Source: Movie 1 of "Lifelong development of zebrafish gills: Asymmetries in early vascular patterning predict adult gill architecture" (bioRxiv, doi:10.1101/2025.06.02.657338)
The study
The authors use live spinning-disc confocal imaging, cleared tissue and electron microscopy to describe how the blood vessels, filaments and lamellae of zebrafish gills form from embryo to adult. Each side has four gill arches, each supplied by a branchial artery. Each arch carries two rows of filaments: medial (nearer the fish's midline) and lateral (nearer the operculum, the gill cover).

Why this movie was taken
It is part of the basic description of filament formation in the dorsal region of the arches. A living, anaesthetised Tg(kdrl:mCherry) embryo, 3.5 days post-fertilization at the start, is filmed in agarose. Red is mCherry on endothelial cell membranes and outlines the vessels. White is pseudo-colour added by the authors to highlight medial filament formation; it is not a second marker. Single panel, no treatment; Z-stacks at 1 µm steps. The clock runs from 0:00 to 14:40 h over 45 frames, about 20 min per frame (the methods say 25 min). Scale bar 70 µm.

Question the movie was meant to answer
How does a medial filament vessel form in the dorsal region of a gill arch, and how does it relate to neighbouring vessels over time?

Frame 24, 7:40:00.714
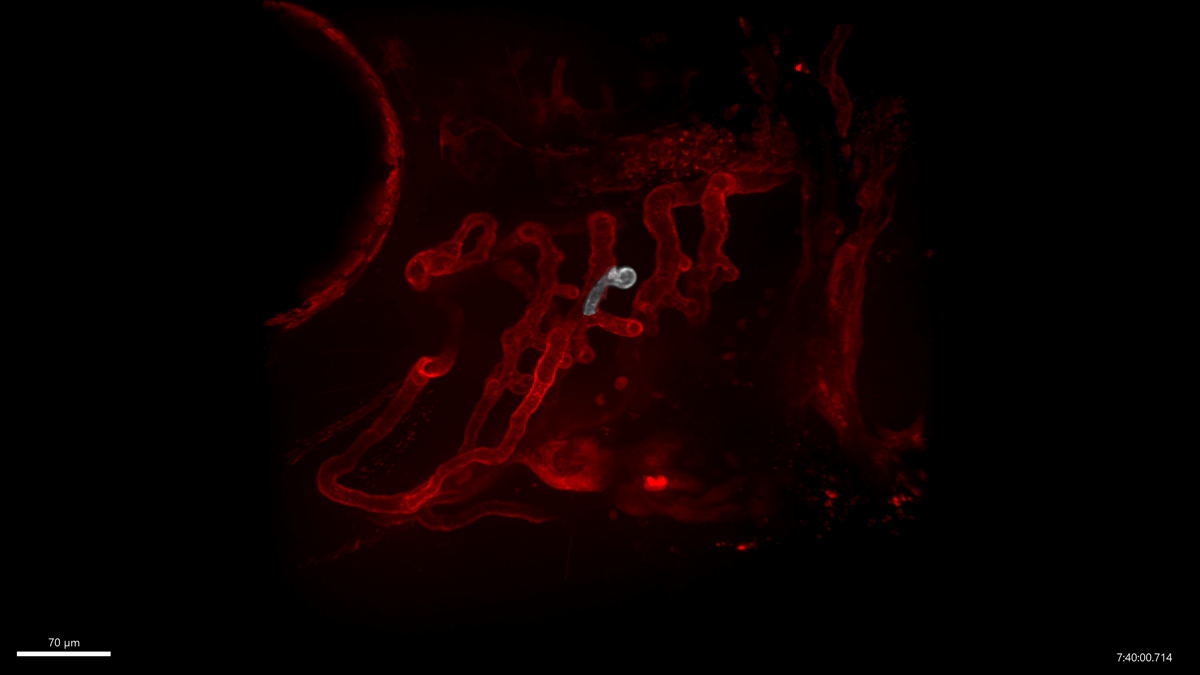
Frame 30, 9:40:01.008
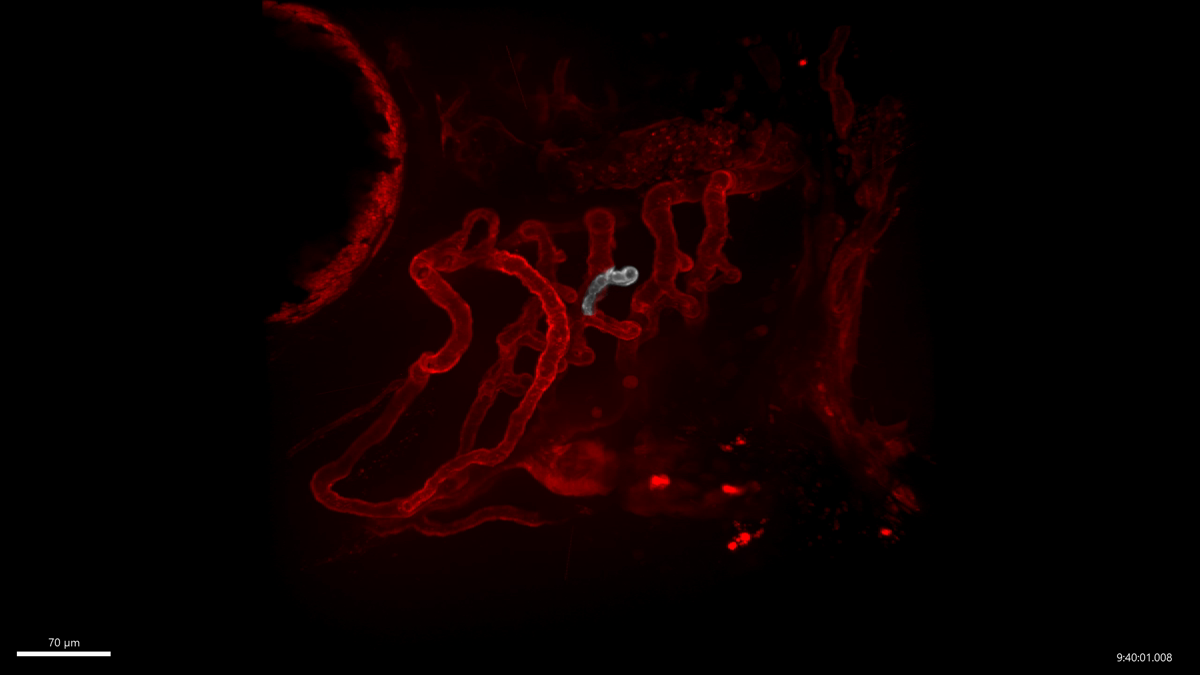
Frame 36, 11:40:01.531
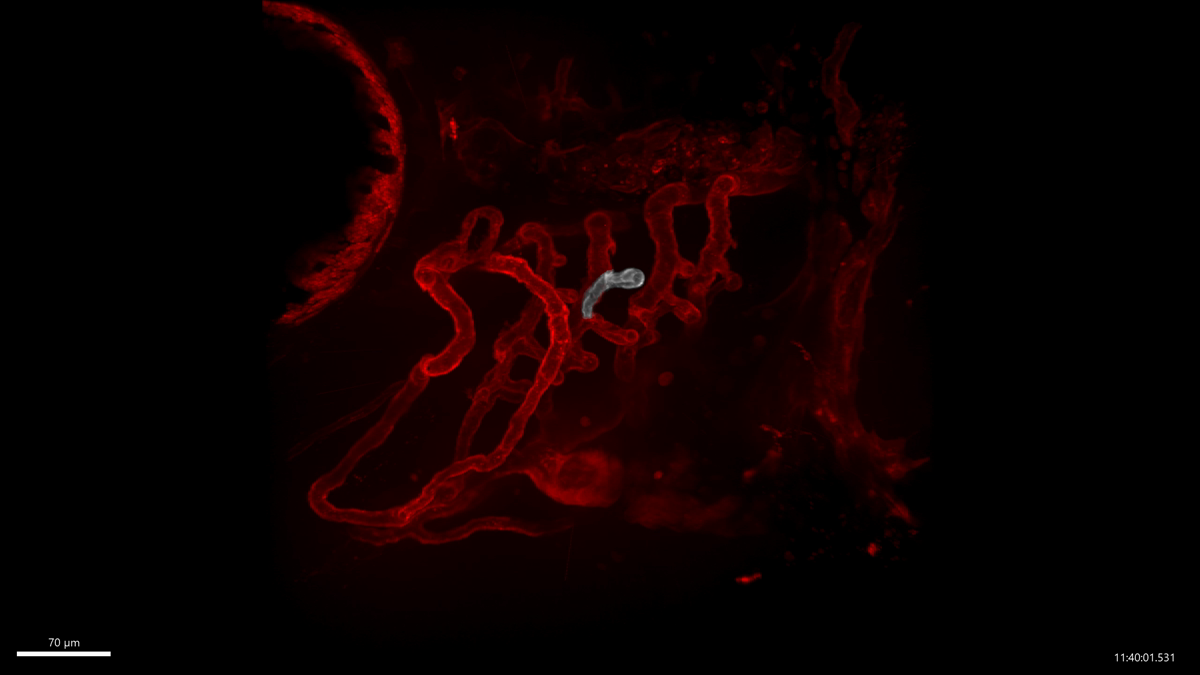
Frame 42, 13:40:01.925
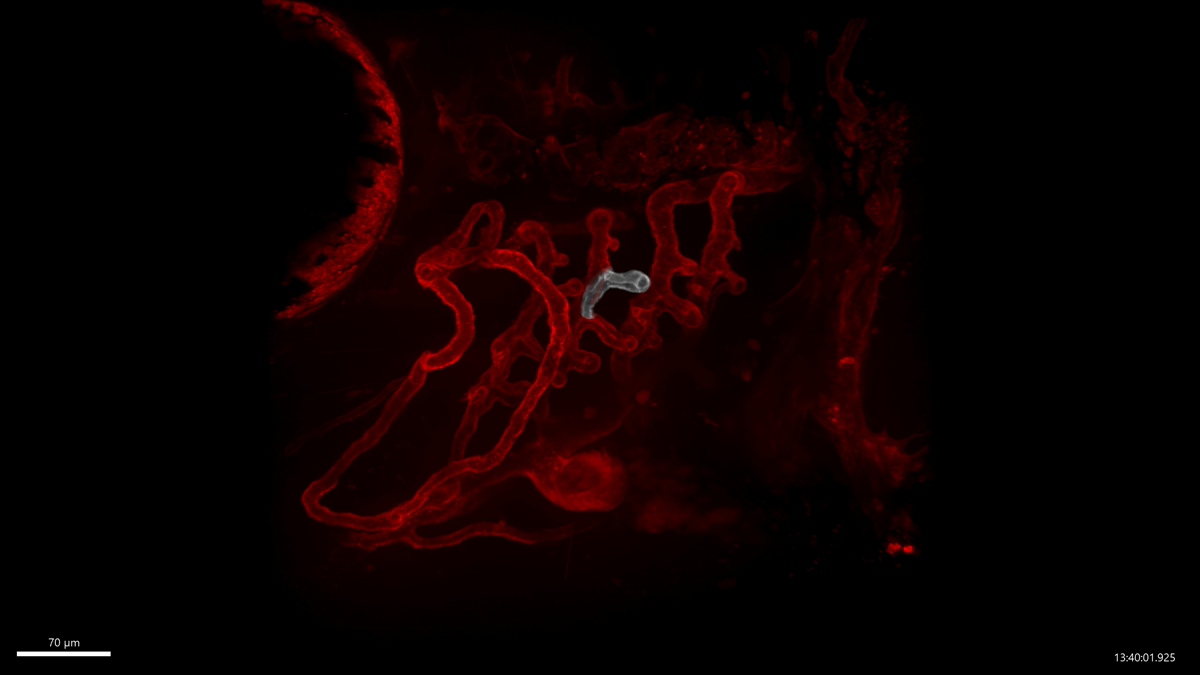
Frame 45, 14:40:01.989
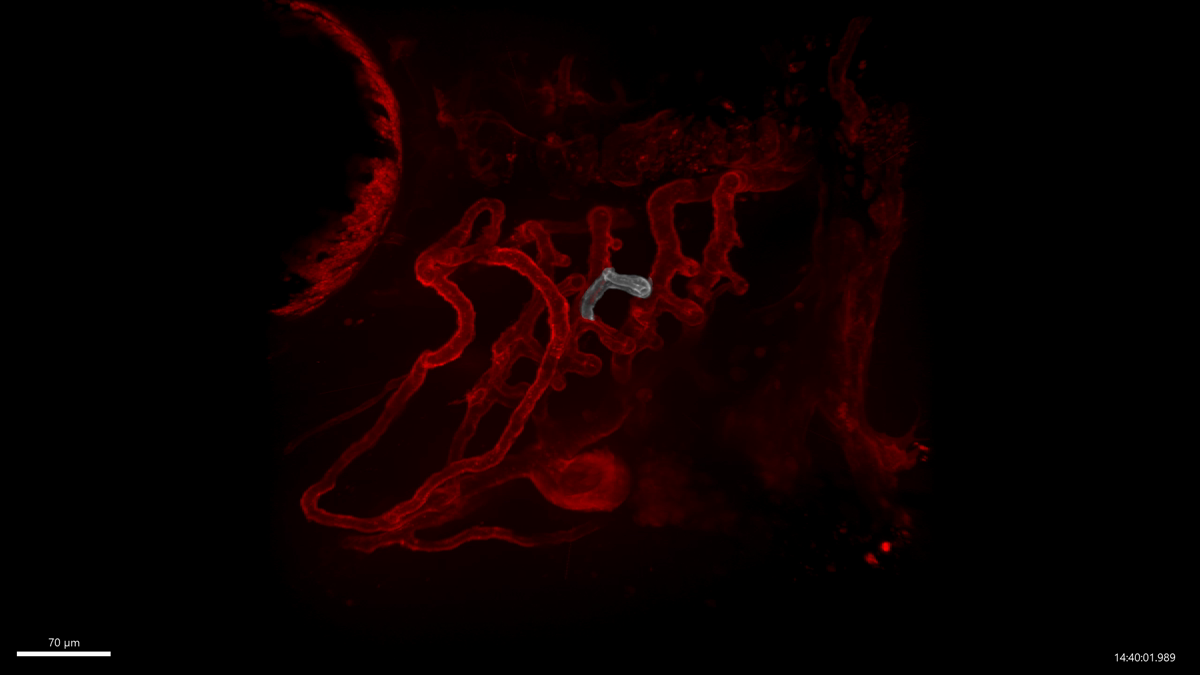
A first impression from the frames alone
A blind-ended bud appears to divide lengthwise into two channels joined at the tip. Seen: from about 12:20 a bright line runs along the limb between its side walls. It first ends in a ring under the tip, then in a small rounded end at 14:40, leaving a dim channel on each side. Known: a mature filament has paired outgoing and returning arteries joined by vascular beds. Inference: one bud could make both limbs itself, by an inner partition or by folding into a hairpin, without two sprouts fusing. The notes raised this; it remains the most informative structural change in the movie. A seam of endothelial junctions or a tilted tip could look similar.

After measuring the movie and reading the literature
The dividing gill bud is a folded loop
In the one gill vessel measured, a bright line that seems to split the bud in two is best read as the two arms of a single hairpin-shaped vessel lying side by side, a loop the authors already describe forming about eight hours earlier.

The decisive tests cannot be run here. Optical sections, dye flow or a junction marker would show whether two lumens exist; the movie is a rendered projection of one highlighted filament.

A gill filament needs one vessel carrying blood out and one bringing it back. The first reader saw a bright lengthwise line in a growing medial filament and proposed that one blind bud makes both limbs, by partition or by folding.

The line is real. Profiles across the limb resolve it in 8 of 8 frames 38-45, with a dimmer channel each side. It does not start at 12:20: by one criterion it is present in 11 of 11 frames from 35 onward, absent in 7 of 7 frames 28-34, and an inner peak is present in 8 of 8 frames 20-27, where tip-ring edges may be responsible. The gap counts against a simple always-visible pair of limbs. I no longer use line movement as support.

'Blind-ended' does not fit these frames. The sprout turns back by frames 10-14 and, by eye, reaches the older neighbouring vessel by frames 19-24. Late on, the lower channel appears to bend into that descending vessel while the upper one ends at the root on the main artery. Lowest-barrier routing inside the vessel agrees in 35 of 43 non-independent seed pairs. It disagrees in both pairs at frame 41 and at one position each in frames 35 and 40, and 17 of 60 positions were untestable. One older, connected neighbour shows a similar inner line and tip ring, but its profiles were imperfect.

So, for this one filament, folding is favoured: about 85% for a hairpin loop, 8% for a seam or fold on one wall, 4% for splitting, the rest artefact or side-by-side fusion. What makes the line clearer late (tilt, lengthening, or opening of a gap) is untested.

The paper already reports the folding. The sprout formed 'a small vascular loop' at 4:20, turned ventrally and merged with the LBA at 8:00, citing this movie. Fig. 4A shows this very filament, including the line at 14:40, and Fig. 4C draws the hairpin. Later-stage figures include open two-limbed loops. The published version, PMC12517346, repeats the account. Intussusception is documented in another zebrafish bed, but nothing here requires it.

What is left is small: an unnamed line in one filament, and whether its two limbs briefly share a wall. Interest is low.

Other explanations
1. Membrane or junction seam, or a fold, on one wall of a single tube (about 8%). For: mCherry is on membrane; projection cannot separate walls from seams; the line is lost in frames 28-34. Against: rounded distal end; channels that usually route differently (35 of 43 pairs).
2. Inner partition or intussusceptive splitting (about 4%). For: similar outline width while the late line appears; absent in 7 of 7 frames 28-34. Against: the vessel is already turned back and, by eye and in the paper, connected; the lower channel appears to lead to the descending vessel.
3. Rendering, focus or mask artefact (about 2%). Against: 11 of 11 frames 35-45 in the unsaturated red signal, and a similar line in the unmasked neighbour.
4. Two sprouts fused within the filament (about 1%). Against: one white bud at the start; the only fusion seen or reported is with the LBA.

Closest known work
Nearest: PMC12517346 (opened, passages), the published version: same sprout, small loop, ventral turn and LBA fusion; this movie is Movie 2 there. Nothing about how the filament forms is left as new; only the unnamed line and its frame-by-frame visibility, in one filament.
PMC10706262 (opened, abstract passages): transluminal pillars in zebrafish caudal vein plexus; precedent for the partition rival in another bed.
PMC4275597 (opened, abstract passage): fin-regeneration tip cells migrate backwards; similar turning, different organ.
PMC12927525 (opened, keyword search only): gill endothelium; the only passage returned was about probe hairpins.
PMC6026200 (not opened; search listing): intussusception in the caudal plexus.

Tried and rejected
Width as a test of one tube becoming two: does not discriminate. Sliding-line argument (line-to-wall distance falling then reopening): withdrawn as support, because the line is unresolved in 7 of 7 frames 28-34 by the stricter criterion and early peaks may be ring edges. Unmasked routing: 4 of 4 testable frames favoured the lower channel, frame 36 untestable; superseded by masked routing, 35 of 43 pairs with failures at frames 35, 40 and 41. Neighbour profiles at fixed coordinates miss parts of the limb in late frames, so no rate is quoted. Movie 2: wrong stage. First script failed on import.

